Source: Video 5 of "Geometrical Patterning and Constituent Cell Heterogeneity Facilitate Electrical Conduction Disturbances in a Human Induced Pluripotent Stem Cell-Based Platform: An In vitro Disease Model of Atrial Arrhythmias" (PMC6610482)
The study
The authors turn human induced pluripotent stem cells (line 201B7) into atrial-like cardiomyocytes with all-trans retinoic acid, grow them as flat sheets in silicone moulds, and test how sheet shape, pacing rate and added atrial fibroblasts affect electrical conduction. The shape imitates the junction of pulmonary veins and left atrium.

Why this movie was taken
It is one of a series at different pacing rates. The sheet is atrial-like cardiomyocytes alone, in the narrow isthmus mould: a strand 1 to 2 mm wide opens abruptly into a wide circular area on the right. Field stimulation is delivered left of the field. The voltage-sensitive dye FluoVolt reports membrane potential; blebbistatin stops contraction. Grey is the preparation; colour is presumably the processed optical signal laid over it (no colour key given). Single panel, field 5.76 × 4.8 mm, about 30 µm per pixel. Sampling was 5 or 10 ms per frame; the movie's frame interval is not stated.

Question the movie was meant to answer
How does electrical activity travel across the field during constant pacing, and is each wave alike?

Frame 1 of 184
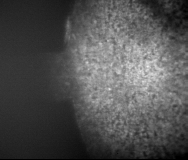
The sheet is a continuous layer of atrial-like cardiomyocytes, built so that a narrow strand, standing in for a pulmonary vein sleeve, opens abruptly into a broad area standing in for the left atrium. In cardiac sheets generally, a depolarizing cell opens its sodium channels and passes current through gap junctions to its neighbours, bringing them to threshold in turn; potassium currents then repolarize each cell, which stays refractory until its channels recover. Blebbistatin blocks myosin, so the cells can fire without contracting.

The mouth of the strand is the test point. There, a few cells must supply current to many resting ones fanning out ahead, a source-sink mismatch that can slow, bend or block a wave. If pacing is indeed 6.5 Hz, a stimulus arrives about every 154 ms, leaving little time for recovery, so successive waves could differ.

At this moment no activation is displayed anywhere: only the grey preparation is visible, with no overlaid FluoVolt signal, so the sheet is probably between waves, though activity below the display threshold cannot be excluded. The broad area looks confluent and finely mottled, without an obvious large gap near the junction. The strand appears much dimmer, possibly from fewer cells, less dye or weaker illumination, so signals there may be harder to detect.

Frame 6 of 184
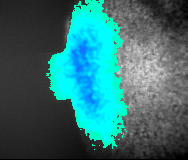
A wave of depolarization has passed the strand's mouth and is invading the broad area, so at this beat the cells at the mouth supplied enough current to bring the larger sink ahead to threshold. FluoVolt signal appears first in patches at the mouth, then joins up and advances about 0.5 mm per frame into the wide sheet, while spreading at least as quickly sideways along its curved edge. Each newly fired cell is presumably exciting its neighbours through gap junctions, producing a broad, slightly ragged front with no visible gap or block. The strongest signal lies just beyond the mouth, among the early-activated cells, consistent with their upstroke being further along.

The strand lights up slightly after the mouth, but its outer limit then stays almost fixed. That probably reflects weak signal there rather than backward conduction, although direct excitation near the junction by the field stimulus remains possible. Any delay at the expansion therefore cannot be judged yet.

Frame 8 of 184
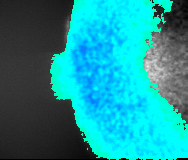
The wave keeps invading the broad area, but its shape has turned inside out: cells on both flanks now fire ahead of those straight beyond the strand's mouth. The central front advances roughly 0.5 mm and then 0.4 mm per frame, so it is slowing slightly. The flanks gain up to about twice that, although measuring along a tilted front exaggerates their true speed. A mouth acting as a simple point source should give a bulging front, so expansion alone does not explain this hollow one. The central cells are perhaps less recovered from the previous beat, or coupling and alignment favour the flanks. Direct excitation along the curved edge by the field stimulus could also contribute, as could display thresholding if the relative dye signal differs between regions.

The central cells are delayed, not blocked. Behind the front, the stronger FluoVolt signal spreads outward as more cells complete their upstroke. It weakens slightly near the mouth, too little to call repolarization. The signal's limit in the strand still barely moves.

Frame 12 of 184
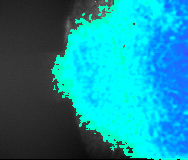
The central cells have now fired too, so this wave captures all of the visible broad area. The flanks closed in on the lagging wedge, and its last visible part, about 0.9 mm long, filled within one frame. That fits a hollow front, where current from both sides converges on few resting cells; in other cardiac sheets such fronts speed up. It confirms that the central delay was not block.

Cells farthest from the strand now reach their strongest FluoVolt signal while those nearer the mouth fade, so recovery has probably begun behind the wave. Signal disappears first along the curved edge on both sides and retreats inward. The mouth, among the first areas to fire, stays lit, and a band beyond it is already weaker. Recovery therefore does not simply repeat activation order, perhaps because action potential duration varies locally, although weaker edge signals would also cross the display threshold sooner.

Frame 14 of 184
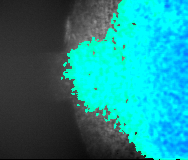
Repolarization now dominates: no new area is firing, and FluoVolt signal is falling across the sheet, including in the late-activated cells far from the strand, which were at their strongest two frames ago. Outward potassium currents are probably overtaking the fading inward currents.

Cells on both flanks drop out first, and the recovery boundary moves inward roughly 0.5 mm, leaving a tongue of still-depolarized cells reaching back to the mouth. The strand's lit tip also recedes, by about 0.3 mm. Pinpoint dropouts are appearing in the weaker band beyond the mouth, so this boundary follows local duration or signal strength as well as firing order.

If this pattern repeats each beat, the next wave would meet better-recovered flanks and a less-recovered centre. That would favour the hollow front seen earlier, making incomplete central recovery a stronger explanation, though still unproven. Cells that lost signal are only below the display threshold, not necessarily at rest or excitable.

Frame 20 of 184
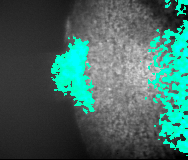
A second wave has begun before the first has fully repolarized. The previous action potentials ended broadly in firing order, from the mouth toward the far cells. The central tongue outlasted both flanks and broke into scattered patches, as neighbouring cells crossed the display threshold at slightly different times. Signal near the mouth was gone for only about three frames before the mouth, strand tip and adjoining edge all lit within one frame, too quickly to show which fired first.

About 15 frames separate the two waves; at 10 ms per frame, that would fit 6.5 Hz pacing. The new front is about 2.3 mm broad and nearly straight, slightly ahead on one flank. Roughly 1.7 mm of tissue without displayed signal separates it from the first wave's tail. That tissue has largely repolarized, but its sodium channels may not have recovered. The centre has had the least recovery time, so incomplete recovery could slow it again; a fixed difference in coupling, alignment or field excitation would make it lag in the same place, so renewed hollowing alone would not separate the two.

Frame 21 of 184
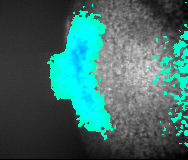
The second wave is conducting into tissue the first has only just left, and its front is hollowing again. Cells straight beyond the mouth gain only about 0.2 to 0.3 mm, while those toward either flank gain about 0.4 mm, turning a nearly straight front shallowly concave. The wave also spreads 0.6 to 0.8 mm sideways along the curved edge. If frames are 10 ms apart, the central advance is only 2 to 3 cm/s, slow enough to suggest reduced sodium-channel availability or weak coupling. The first wave crossed these same cells faster, so short recovery probably contributes to the slowing, even if a lasting difference in tissue properties helps decide where the lag appears.

FluoVolt signal strengthens just inside the sheet as those cells continue their upstroke. It stays weaker in the strand, whose outer limit barely moves. Meanwhile, the first wave's far tail thins into islands as more cells repolarize, keeping recovering tissue open ahead.

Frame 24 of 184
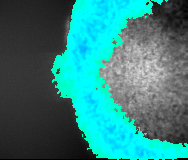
The second wave is now failing to conduct through the centre while it travels on around both flanks. Cells beyond the mouth advance the front only about 0.1 mm over three frames and not measurably in the last one, and the stalled border now extends obliquely onto both flanks. Farther out, the wave keeps moving: one arm gains roughly 2.4 mm in three frames and reaches the far limit of the field, and the other also pushes ahead.

The first wave's remnants have disappeared, so the central cells look repolarized yet are not firing. Their sodium channels have probably not recovered enough for the current arriving from the mouth. Because these cells conducted the previous beat, fixed poor coupling alone cannot explain the stall, and rate-dependent refractoriness becomes the stronger explanation. Weak responses below the display threshold remain possible.

Behind the stalled border FluoVolt signal is fading, so the driving current is probably waning. The centre could still be invaded later from the flanks.

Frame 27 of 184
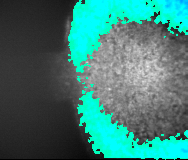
The second wave has split in two: its blocked middle is repolarizing while both arms keep conducting around the unexcited centre. FluoVolt signal vanishes from the strand, and the lit band at the mouth shrinks from both sides to scattered patches. The stalled border has retreated by up to about 0.6 mm on one flank, so current from the mouth did not rescue the centre.

Cells at the mouth stayed lit for only about seven frames, against roughly twelve in the first beat. Short action potentials after little recovery are typical of cardiac cells, and the resting centre probably drained current too.

The arm that lagged now reaches the far limit and spreads about 1 mm in three frames. The other has slowed at the centre's margin, gaining at most a few tenths of a millimetre inward. If the centre recovers, it could be invaded from its flanks or far side, a possible route to reentry, but no such invasion is visible yet.

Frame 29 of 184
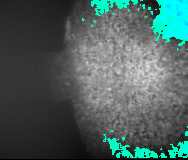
The second wave survives mainly at the far end of one arm, where it is starting to turn inward while the rest of both arms repolarizes. Over two frames FluoVolt signal is lost from the mouth outward along both flanks, the trailing edges retreating well over 1 mm and leaving only patches near the field margins. In the other arm the inner border withdraws, so current from that side is not exciting the centre.

At the surviving end, cells that were unlit now fire. The front gains about 0.2 to 0.5 mm inward, and part of its edge creeps back toward the strand. A dark gap separates this active region from its own fading arm, leaving the wave with a free end. The tissue here has probably just recovered enough to fire again, perhaps with few sodium channels available, which would explain the slow advance. This makes return through the blocked centre more plausible, but the centre remains unlit and reentry is not yet shown.

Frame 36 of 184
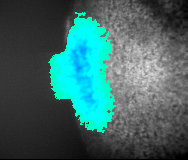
The second wave is over and the strand's mouth has launched a third, which is conducting forward well. Cells at the surviving arm's end carried the front at most another 0.3 mm inward, then lost FluoVolt signal within about two frames without entering the centre, and the whole visible sheet went quiet. The wave either died in poorly recovered tissue or left the field, so the return path I considered plausible was not taken here.

The mouth fired again about 15 frames after the second wave, the same spacing as before, which points to the pacing stimulus rather than reentry. Its cells had been unlit for about seven frames, against three before the second wave, and the centre had skipped a beat. The central front now gains about 0.5 mm in one frame, well above the second wave's early 0.2 to 0.3 mm and similar to the first's. Longer rest probably restored sodium-channel availability, strengthening refractoriness as the cause of the block. The flanks still lead slightly, so some of the hollow shape may reflect fixed tissue properties. Whether the whole centre will conduct remains to be seen.

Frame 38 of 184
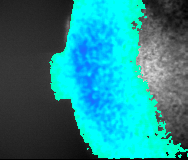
The third wave is now conducting through the centre that blocked the second, but that centre still lags the flanks. Straight beyond the mouth, the front gains about 0.6 mm and then 0.45 mm, apparently passing the earlier stall line without stopping. Meanwhile the flanks gain up to about 1 mm per frame, and one arm runs along the margin to the far limit of the field, leaving a hollow front again.

The centre skipped the last beat, so it has rested longer than the flanks, which fired. Its lag therefore cannot be explained by short rest after its own last full action potential. A fixed feature such as weaker coupling is not enough either: in a companion recording of the same sheet, paced more slowly at one beat per 20 frames, the front crosses almost straight and faster. The centre probably has some weakness that shows only at this faster rate. Slow recovery of sodium channels, or weak depolarization of the centre by the blocked beat, too small to be displayed, could contribute.

Behind the front, strong FluoVolt signal spreads outward from the mouth as more cells complete their upstroke, and no repolarization is visible yet.

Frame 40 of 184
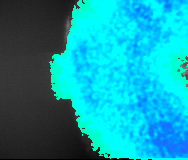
The third wave has now captured nearly the whole visible sheet, including the centre that blocked the second, so that block was functional and reversible rather than a permanent break in the tissue. The central front gains about 0.35 mm in one frame, then roughly 0.9 mm in the next, as the flanks narrow the hollow to a wedge and close it to a small unexcited patch at the far limit. As in the first wave, this late speed-up fits current from both sides converging on few resting cells. It may owe more to front shape than to faster local conduction.

FluoVolt signal is now strongest in the far flanks, while cells near the mouth fade and the signal withdraws slightly from both curved edges, suggesting that repolarization is starting.

The centre has thus conducted, blocked and conducted on successive beats. This could be 2:1 conduction there, but three waves cannot establish it. The fourth will test whether having just fired leaves the centre refractory again.

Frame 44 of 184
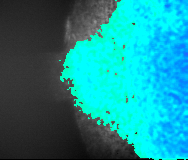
The third wave finishes capturing the sheet and then recovers flanks first. The last unexcited patch fires within one frame, and FluoVolt signal in the far cells peaks about a frame later before declining, so outward potassium currents are probably gaining over the remaining inward current.

Both flanks repolarize quickly, losing up to about 1.2 mm of lit tissue, mostly in the last two frames. A tongue of depolarized cells still reaches the mouth, the strand's lit tip recedes about 0.3 mm, and pinpoint dropouts appear in the weaker band beyond the mouth. This closely repeats the first wave.

The flanks had fired on the previous beat while the centre rested; in cardiac cells generally, longer rest lengthens the next action potential. That could help prolong the tongue, alongside fixed differences in duration or signal strength. The mouth has already stayed lit longer than in the second beat. If the spacing holds, the next stimulus comes around frame 50, when the centre will again have had little time to recover.

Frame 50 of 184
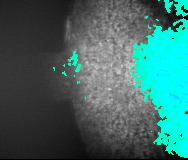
The third wave is still repolarizing in the far sheet as the mouth begins a fourth, on the predicted schedule of about 15 frames. Sparse FluoVolt patches appear across the mouth and at the strand tip, on the strand side of where the last signal vanished, so they look like new firing rather than leftover depolarization.

The central tongue broke up within about three frames. A band beyond the mouth recovered first, isolating an island of cells just inside the mouth that stayed depolarized slightly longer. Recovery therefore did not simply follow firing order here; local differences in potassium current or in signal strength could explain this. In the far sheet, signal weakens everywhere and both flanks retreat, while the central recovery border barely moves.

The mouth has been without signal for only two frames, against three before the second wave, and roughly 1.7 mm of unlit tissue separates it from the old tail, much as it did then. Central block is therefore likely again, though not yet seen.

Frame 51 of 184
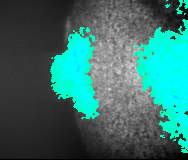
The fourth wave is established and is now gaining on the third wave's tail. Cells at the mouth, strand tip and adjoining curved edge join into one depolarized area about 2.8 mm wide, within a single frame of the first patches. FluoVolt signal is strongest where the largest patch appeared, so those patches were early upstrokes. This suggests that the mouth fired first, which the second wave was too fast to show, though weak strand signal could hide earlier firing there.

The front moves about 0.4 mm forward, against roughly 0.7 mm sideways along each edge. Fast edge conduction or direct excitation by the field stimulus could explain that difference. Meanwhile the central tail recovers by only about 0.15 mm, narrowing the unlit gap to about 1.4 mm.

Each newly reached cell therefore probably has less recovery time than the one before, as in the second beat. The front is still almost straight, and central block has not occurred.

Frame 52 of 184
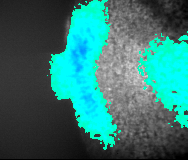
The fourth wave is slowing in the centre just as the second did, while its flanks keep conducting. Straight beyond the mouth the front gains only about 0.2 mm, half its previous step and less than half the third wave's early advance. It gains up to 0.4 mm toward one flank and 0.8 to 0.9 mm along both curved edges, so the nearly straight front has become concave. The same cells conducting faster after a long rest and slower after a short one points to sodium-channel recovery limiting conduction, on top of the rate-dependent central weakness already suspected.

Cells just inside the sheet depolarize further, with stronger FluoVolt signal, so current is still available to push the front. The third wave's tail recovers fast on its flanks, by up to about 0.75 mm, but only 0.1 to 0.2 mm centrally. The unlit gap is still about 1.3 mm, so the front has not run into depolarized cells. The centre is slowed, not yet blocked.

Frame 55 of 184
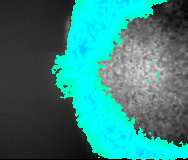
The fourth wave is now blocking in the centre, as the second did, while both arms carry it around the flanks. Cells straight beyond the mouth advance the front only about 0.1 mm over three frames, none of it measurable in the last, and the stalled border extends obliquely onto both flanks. One arm gains about 2.2 mm and reaches the far limit of the field; the other gains about 1.8 mm.

The third wave's tail breaks into islands and almost vanishes, so the front stopped short of displayed depolarization. Cells ahead have probably repolarized without regaining enough available sodium channels.

The centre has now conducted, blocked, conducted and blocked, consistent with 2:1 conduction there while the flanks, which recover earlier, fire every beat. Successive waves are therefore not alike but alternate.

FluoVolt signal behind the border peaked early and is fading, and the strand's tip is receding, so the driving current is probably waning. Later invasion from the arms remains possible.

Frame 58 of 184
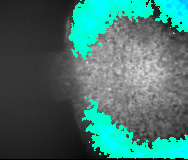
The fourth wave's blocked middle repolarizes while both arms live on at the flanks, closely repeating the second beat. FluoVolt signal leaves the strand tip first. The lit band at the mouth then thins from both sides, and within the last frame breaks into a gap of roughly 1.2 mm, so current from the mouth never rescued the centre. The third wave's last islands vanish too, yet the central cells still do not fire.

Mouth cells stayed lit for about seven frames, against about twelve in the first and third beats. Long and short action potentials thus alternate with conduction and block. In cardiac cells generally, short rest shortens the next action potential, which could explain this alternans; loss of current into the resting centre may add to it.

The arm that lagged reaches the far limit, and its strongly depolarized end turns inward by about 0.3 mm per frame, almost severed from its own fading arm. The opposite arm creeps inward only at its far end. Neither has invaded the centre, so reentry is not shown.

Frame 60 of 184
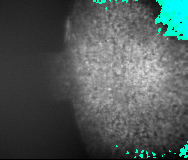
The fourth wave is dying back to a single remnant, at the far end of the arm that lagged, while both arms behind it repolarize. FluoVolt signal clears from both flanks in sequence from the mouth outward, with trailing edges retreating roughly 0.8 mm in the first frame and only scattered patches left after the second. In the opposite arm the inner border withdraws, so the slight inward creep I noted there did not become an invasion of the centre.

The remnant's front gains about 0.2 mm inward and then almost stalls. A few patches appear along its strand-facing edge, but that border hardly advances, and its strongest signal is fading. Its cells are probably supplying too little current to excite poorly recovered neighbours. The wave now has a free end, as in the second beat, but no return path is visible. With two beats ending alike, this repolarization pattern supports a stable long-short alternation, with reentry still not shown.

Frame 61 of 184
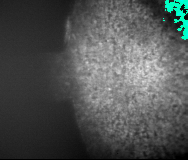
The fourth wave is going out in its last visible cells, at the far end of the arm that lagged, without re-exciting the centre. In one frame these cells lose their strongest FluoVolt signal. Their strand-facing border retreats about 0.3 to 0.5 mm and gaps open within the patch, so repolarization is overtaking them almost together as well as from behind. The border facing the centre gains nothing measurable: its front has stopped, and few depolarized cells remain to supply current across it. The scattered patches along both flanks and at the opposite arm's far end have also vanished.

The patches I noted along the strand-facing edge were therefore leftover or fading depolarization, not the start of a return path. Activity could still continue beyond the field.

If the spacing holds, the mouth should fire around frame 65. The centre will then have skipped a beat, so alternation predicts that it conducts.

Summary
Cardiomyocytes conduct by exciting neighbours, presumably through gap junctions, and must repolarize and recover sodium channels before firing again. Here the strand's mouth fired twelve times in 184 frames, on average every 15.3 frames; at 10 ms per frame, an assumed interval, that fits 6.5 Hz. The notes follow the first four waves, starting near frames 4, 20, 35 and 50; the later eight were checked for the same pattern.

The first wave (frames 4–12) captured the whole visible broad area, with a central lag. Its flanks recovered first, leaving a tongue of depolarized cells toward the mouth. The second wave met little-recovered tissue, stalled in the centre by frame 24, about 1 mm beyond the mouth, travelled around both flanks and was gone by frame 32. The third wave (frames 35–44) conducted through the same centre, so the block was reversible. The fourth wave stalled there again by frame 55, and only a remnant remained at frame 61. Mouth cells stayed lit about twelve frames in conducted beats and seven in blocked ones. Incomplete sodium-channel recovery where the strand opens out, added to a central weakness that appears at fast pacing, probably explains this; reduced sodium-channel availability is known to favour block at tissue expansions (PMC4217357).

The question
The waves are not alike: all twelve alternate strictly between two patterns. Odd-numbered waves enter from the mouth, run faster along the flanks, then close over the centre (as in frames 4–12 and 35–44). Even-numbered waves enter, slow and block in the centre, and continue only as two arms (as in frames 20–31 and 50–61). The centre thus conducts 2:1 throughout the recording, while the flanks fire every beat. No reentry appeared. The movie answers clearly for the visible broad area at this pacing rate. Conduction within the dim strand, and any delay at its mouth, cannot be judged.

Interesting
First, the centre lags even in conducted waves, after skipping a beat. In a companion recording of the same sheet at one beat per 20 frames, about 5 Hz on the same assumption, every beat conducts and the front is almost straight and faster. A fixed difference in coupling, alignment or field excitation is therefore not enough; the lag needs fast pacing. Slow sodium-channel recovery, or undisplayed partial depolarization of the centre by each blocked beat, could explain it. I am confident of the lag and its rate dependence, not its cause. Microelectrodes in the centre during blocked beats would test this.

Second, lit duration at the mouth alternates with central conduction, about twelve and seven frames, while the flanks stay lit six to eight frames on every beat. The mouth's preceding rest alternates too, about eight and four frames, so short rest may shorten its action potential, or the unexcited centre may drain current. The alternation is clear over twelve beats; direction of cause is uncertain. Fine steps in pacing rate, with microelectrode recordings at mouth and centre, could show whether duration alternans precedes block.

Third, in the five blocked beats whose end is recorded, the last visible activity was at the far end of the same arm, turning inward before dying; the sixth was heading the same way when the movie stopped. This could be a reentry path that narrowly fails, though activity may continue outside the field. In another companion recording of this sheet, with irregular beats about 14 frames apart, a wave that left along only one flank went round the far side and back along the other to the mouth, which looks like one reentrant turn, although the next stimulus was due at about the same time. I am sure of the pattern here, less of its meaning. A wider field, with a timed extra stimulus at that end, would test it.

